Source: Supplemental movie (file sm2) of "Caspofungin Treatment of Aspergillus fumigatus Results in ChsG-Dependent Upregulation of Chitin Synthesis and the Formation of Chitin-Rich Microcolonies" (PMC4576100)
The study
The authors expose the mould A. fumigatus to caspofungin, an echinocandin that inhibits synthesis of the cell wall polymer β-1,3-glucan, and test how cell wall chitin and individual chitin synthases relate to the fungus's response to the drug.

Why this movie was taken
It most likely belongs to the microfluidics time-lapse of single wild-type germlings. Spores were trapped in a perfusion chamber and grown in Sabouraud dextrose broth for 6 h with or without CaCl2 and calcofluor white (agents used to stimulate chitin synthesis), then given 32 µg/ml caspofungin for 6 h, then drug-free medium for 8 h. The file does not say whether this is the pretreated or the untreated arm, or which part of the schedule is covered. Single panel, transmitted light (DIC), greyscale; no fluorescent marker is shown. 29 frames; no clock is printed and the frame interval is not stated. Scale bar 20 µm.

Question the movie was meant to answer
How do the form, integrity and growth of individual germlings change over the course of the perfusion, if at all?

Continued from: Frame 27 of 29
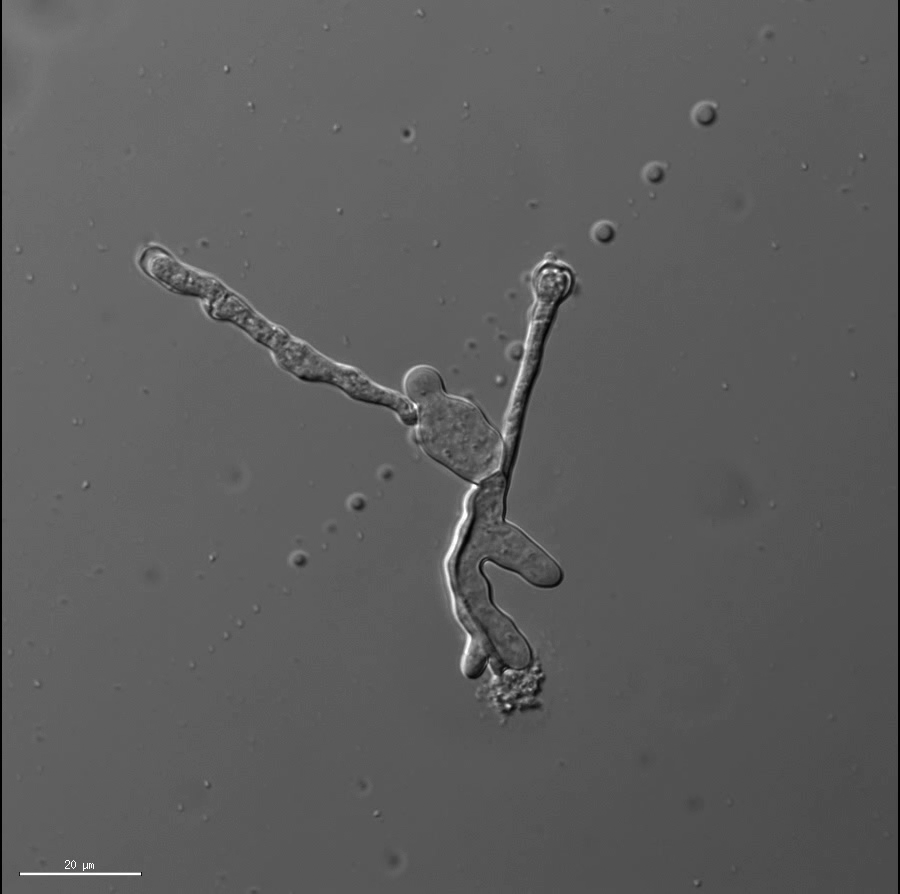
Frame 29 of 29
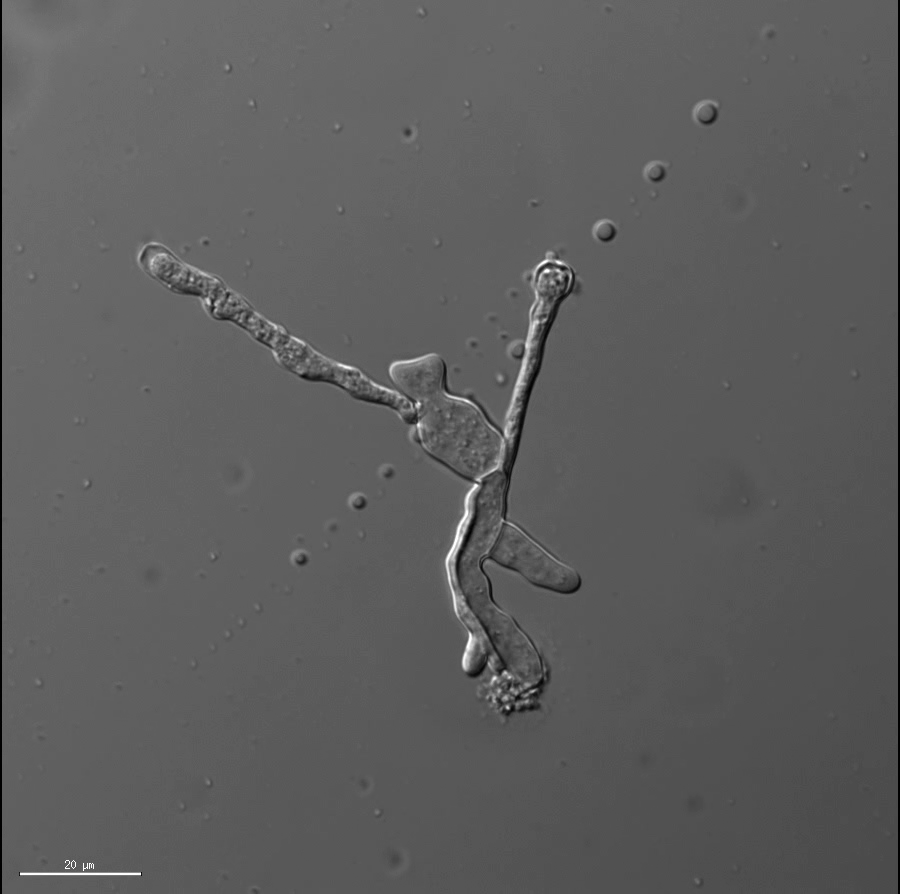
The survivor has divided itself into more compartments, and its growth then slows at all three sites. Within one interval a sharp cross-wall appears at the base of the side branch and persists, probably a septum. It confirms the branch as a hyphal compartment and could limit losses if one tip bursts, as the earlier septum did.

In that same interval the conidium's dome flattens and flares from about 6 to 9 µm wide, with two blunt corners. This suggests its single growth site has split or spread, perhaps because vesicle delivery is poorly focused or the new wall is uneven. The branch gains about 2 µm and the main tip slightly more. In the last interval the branch adds under 1 µm and the other sites barely change.

This pause could reflect renewed wall stress or a shorter frame interval. No new lysis occurs, and neither original tube recovers. The movie ends with regeneration from one surviving conidium, but cannot show whether drug removal or chitin allowed it.

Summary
A hypha stays intact while its new wall, mainly β-1,3-glucan and chitin, resists turgor; septa can isolate damage. Frame intervals are not stated, so I use frame numbers. Both germlings begin with irregular tubes (frame 1). They turn finely granular by frame 2 and pull back from the wall at their tips by frames 3–4; neither original tube grows again, so both are probably dead. One conidium swells from about 6 to 8 µm (frames 1–3) and sends out a new germ tube (frames 4–12), with a septum at its base from frame 10. That tube bursts at its apex between frames 12 and 13, but the conidium stays full. A replacement tube then grows from the septum through the dead one (frames 15–27), forms a side branch (from frame 22), and the conidium starts another outgrowth (frames 26–29). Further septa appear at frame 24, at the tube's base, and at frame 28, at the branch's base. The conidium's body keeps a width of about 7 µm while the first tube grows (frames 4–15), then widens to nearly 10 µm by frame 23 and 10–11 µm at the end.

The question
The movie answers this partly. It shows form, integrity and growth changing in two germlings: halted original tubes (frames 4–29), regrowth from one conidium (frames 4–12), apical lysis (frame 13), then regeneration by septal regrowth, branching and new septa (frames 15–29). The second germling never recovers. Wide, blunt outgrowths suggest wall shaping remains abnormal even as growth returns.

The movie cannot by itself link these changes to caspofungin's arrival or removal. A labelled companion movie shows granular dead compartments, burst tips, regrowth inside a burst branch and wide, septate outgrowths while caspofungin is still flowing, so regrowth here need not mean washout. Bursting there also continues after the return to fresh medium. That movie holds about 12 distinct images in caspofungin and about 16 in fresh medium, so these 29 frames could be the same two phases at about 30 min each, which would put the switch near the burst; this is a guess. Without wall labelling, the movie also cannot show whether chitin enabled survival, and two cells give no survival rate.

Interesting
1. The septum may be both a barrier and a growth site: the conidium survives its tube's lysis, then extends through the dead wall (frames 13–27). I am fairly confident of the regrowth, less so of its mechanism. In other work, septation-deficient *A. fumigatus* suffers widespread hyphal damage in echinocandin (PMC8376064). Test Woronin body mutants, with labelled chitin synthases and glucan synthase at the septum.

2. The first tube may have grown inside the injured neighbour, or tightly against it, widening their shared outline (frames 7–11) and lysing soon after its tip emerged (frames 12–13). This could mean that outside support lets a weak apex extend. Confidence is low: DIC cannot resolve the overlap, and a medium switch could also explain the timing. Test with differently labelled strains and confocal sections, and compare lysis of free and confined tips.

3. The conidium begins to widen only after its tube has burst, and its late outgrowth flares into two corners (frames 15–29). Expansion may have become poorly polarised, or the wall too soft. I am confident of the shapes and sizes, unsure of the cause. Test by imaging polarity markers, vesicles and wall stain while timing drug removal.

